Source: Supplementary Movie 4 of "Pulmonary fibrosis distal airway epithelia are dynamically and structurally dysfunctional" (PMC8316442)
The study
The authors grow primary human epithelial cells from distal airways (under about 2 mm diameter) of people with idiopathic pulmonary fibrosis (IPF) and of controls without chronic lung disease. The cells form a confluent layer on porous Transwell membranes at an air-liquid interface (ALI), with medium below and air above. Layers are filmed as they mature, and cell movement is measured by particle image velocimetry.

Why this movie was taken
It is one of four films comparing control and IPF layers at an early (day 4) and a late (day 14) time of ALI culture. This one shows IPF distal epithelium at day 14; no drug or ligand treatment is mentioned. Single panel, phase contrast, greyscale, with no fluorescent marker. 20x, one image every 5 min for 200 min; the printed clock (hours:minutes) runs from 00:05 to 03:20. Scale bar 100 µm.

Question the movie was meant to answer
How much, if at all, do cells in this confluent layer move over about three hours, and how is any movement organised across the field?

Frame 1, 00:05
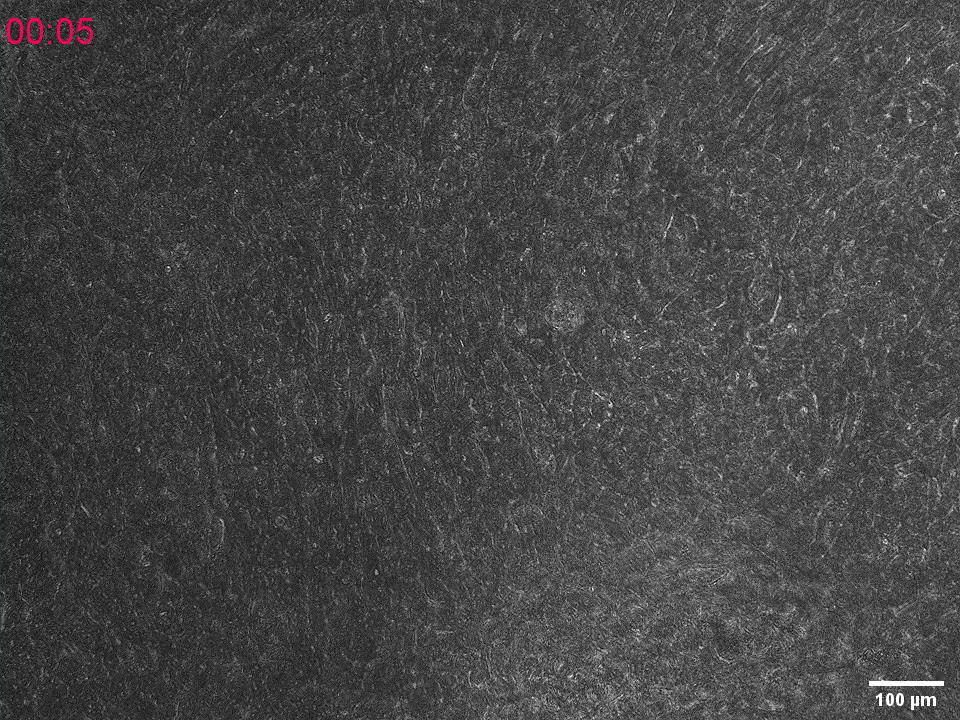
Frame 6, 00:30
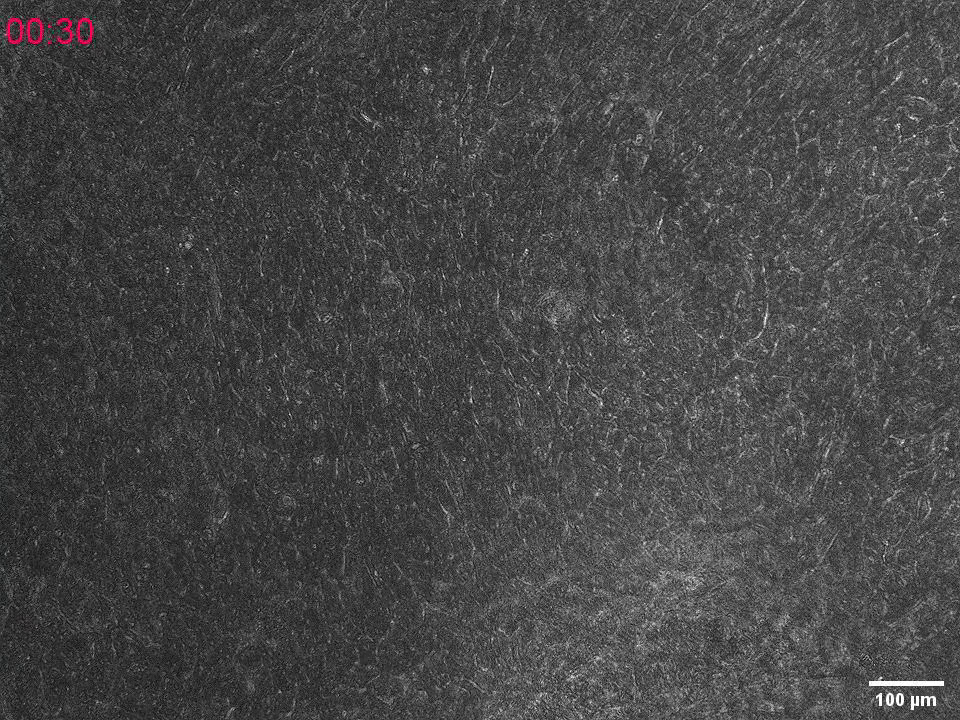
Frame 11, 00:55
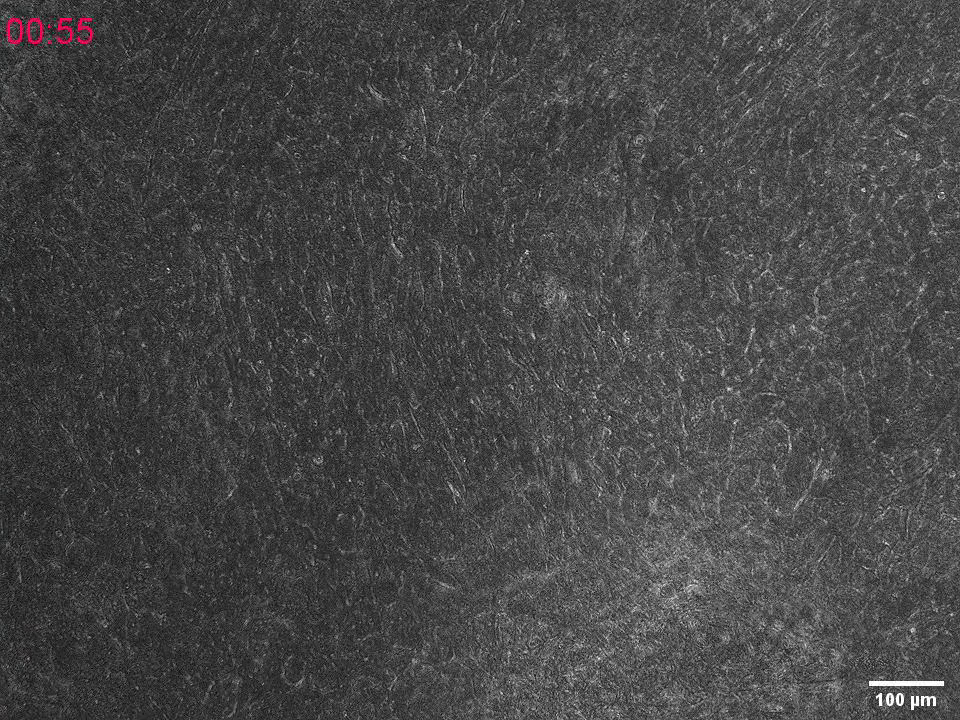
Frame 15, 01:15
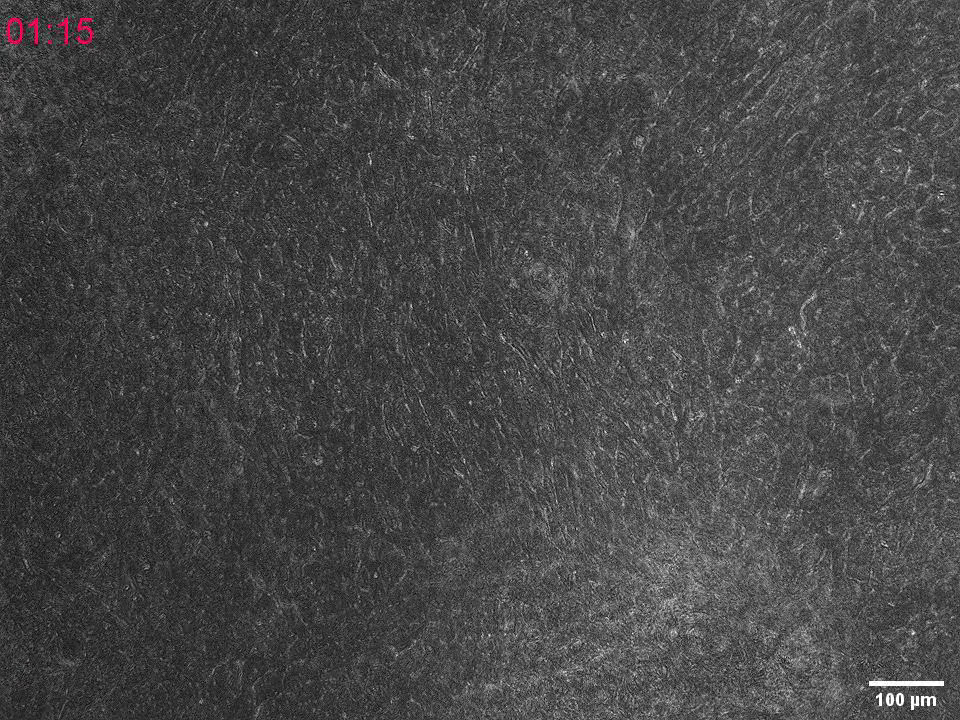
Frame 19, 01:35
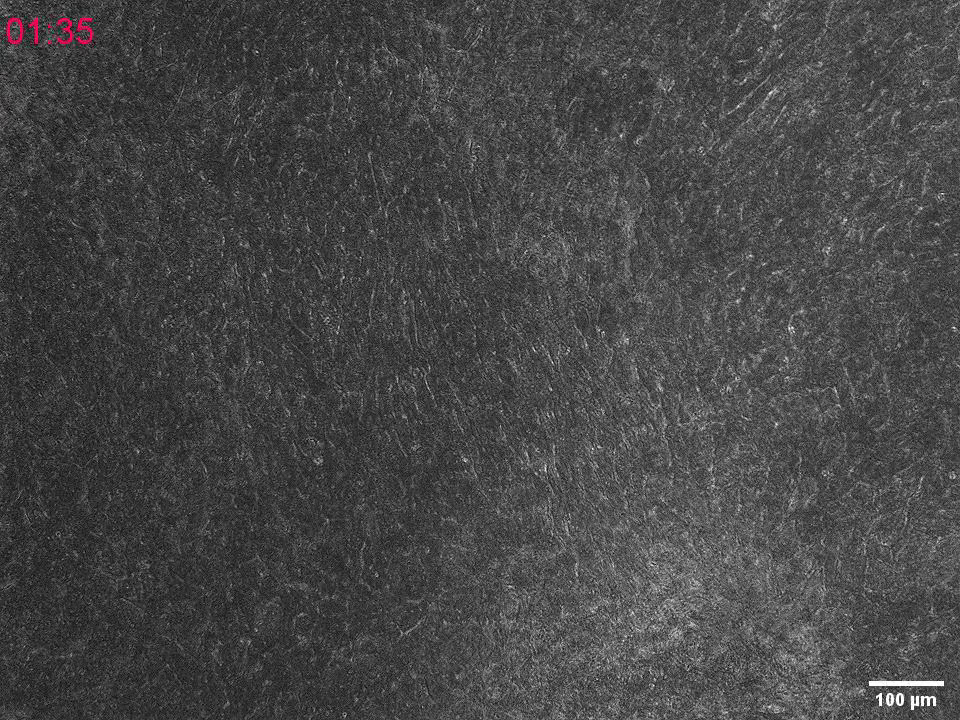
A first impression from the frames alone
Fast, sustained flow in a gap-free day-14 layer with no wound or added stimulus. The frames show motion at about 1 µm/min throughout, no gap opening, and fixed specks that exclude stage drift. In other airway cultures, maturing layers usually slow and jam. My earlier comparison put the companion day-4 layers at about 0.3 to 0.7 µm/min and found no detectable flow in the day-14 control. The IPF layer therefore seems to move faster when older, rather than merely failing to stop. Inference: something acquired during IPF culture maintains or increases polarised crawling, perhaps altered adhesion, self-made matrix or autocrine signalling.

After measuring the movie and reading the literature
Diseased airway sheet keeps flowing at day 14
In the one film examined, a confluent sheet of airway cells from a person with pulmonary fibrosis is still streaming briskly at day 14, when the healthy sheet has stopped; the paper already plots this, including a somewhat higher speed at day 14 than at day 4, and the movie's scale bar appears to be drawn wrongly.

What cannot be settled first: there is one film per condition, donors are not named, and no movie tests cause. The claims below concern these films; the multi-donor evidence is the paper's.

The IPF layer at day 14 is moving. A central band streams up while cells on the right stream down and left for the whole 200 minutes. Opposed streams in one field cannot be stage drift. After removing whole-field motion, 13 of 13 sampled frame pairs move faster than every pair in the day-14 control. Flow repeats in the one other IPF day-14 film opened and is absent in both day-14 controls.

Whether the layer is faster at day 14 than at day 4 is less secure. With the static pattern and whole-field motion removed, 13 of 13 pairs exceed every day-4 IPF pair at 10 and 15 minutes, but ranges overlap at 5 minutes, and the ratio of means runs from 1.2 to 2.7 with processing. Measured on unprocessed images, the median order reverses, because fixed pattern pulls estimates to zero in the day-14 film. Focus also changes in the day-4 film.

Absolute speed is probably overstated. Methods give 0.755 µm per pixel, yet the 100 µm bar is 75 pixels in all six movies, as if the ratio were inverted. Membrane spot density favours the Methods value. True flow is then about 29 µm/h, near 0.5 µm/min rather than 1, if the movie is at analysis resolution.

The biology is already in the paper. Fig. 1d shows IPF speed going from about 12 at day 4 to 17 µm/h at day 14 while control drops below 2. The paper also supplies a cause for not stopping: secreted amphiregulin stays high, and blocking EGFR, YAP or amphiregulin itself stops IPF layers, while activating the pathway starts control layers. This supports the reader's autocrine guess. Matrix and adhesion were not tested.

Two results go against an accumulating accelerator. ERBB2, EGFR and AREG transcripts in IPF are about level from day 4 to 14, and untreated IPF speed declines over the 144 hours after day 14, as it does in the 48-hour film. The safer reading is failure to jam, with a modest plotted rise before day 14 that remains unexplained in the passages read.

Related layers behave alike: asthma jams late (PMC13213797) and COPD stays mobile (PMC8919336).

Verdict: real, in the source paper, low interest. The by-product is a caution about the scale bar and fixed-pattern bias.

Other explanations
Stage or focus drift as the source of flow: opposed streams and a near-still fixed pattern exclude uniform drift. Under 3%.

Processing and focus explain much of the d4-d14 difference: day-4 films start focused on membrane pores, their speeds rise with longer lag (IPF d4 mean 14.9 to 22.0; IPF d14 29.2 to 32.3 µm/h), and unprocessed grey PIV reverses the median order. For d14 being faster: 13 of 13 pairs at 10 and 15 min after whole-field and static removal, and the paper's multi-donor curve. About 30%.

Fast field or donor: film mean about 29 µm/h against plotted mean about 17; the fixed-pattern bias in unfiltered PIV (15.6 in this same movie) could equally account for the gap. About 50%.

Acquired matrix or adhesion change: untested here or in the passages read; about 20% as a contributor. One antibody against amphiregulin being enough to stop the layer argues that it is not sufficient alone.

Maturation-linked change in cell make-up: MUC5B-positive cells rise from about 8% to 47% in IPF between days 4 and 14 (Supp. Fig. 1d), correlation only; about 15%. Proliferation: against, Ki67 falls and equals control (Supp. Fig. 1b); under 5%.

Partial epithelial-to-mesenchymal change: authors report none after EGFR-YAP stimulation of control layers; about 10%.

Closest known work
PMC8316442 (source, opened): same movie, same observation, the day series and a mechanism. Left as new: nothing biological; only the scale-bar mismatch and the fixed-pattern bias.

PMC13213797 (2026, passages read): asthma and TGF-beta-primed airway layers jam late, some moving at day 10 or 14; cites delayed jamming in IPF, COPD, asthma. Differs: TGF-beta route, large donor variation.

PMC8919336 (2022, passages read): COPD and smoke-exposed layers move faster, through more polymerised actin. Differs: disease, mechanism.

PMC7026004 (not opened, abstract opening only): radiation unjams a mature airway layer. Differs: added stimulus.

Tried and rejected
PIV without pattern removal: lowers the main movie (0.49 vs 0.93 µm/min) and on unprocessed grey reverses the d4-d14 median order; set aside because fixed streaks are visible in kymographs, but reported. Lag and drift-removal test added. Speed from drawn bar: replaced by Methods pixel size. Fixed specks as sole proof against drift: insufficient. Literature: four searches, no independent IPF day series found.

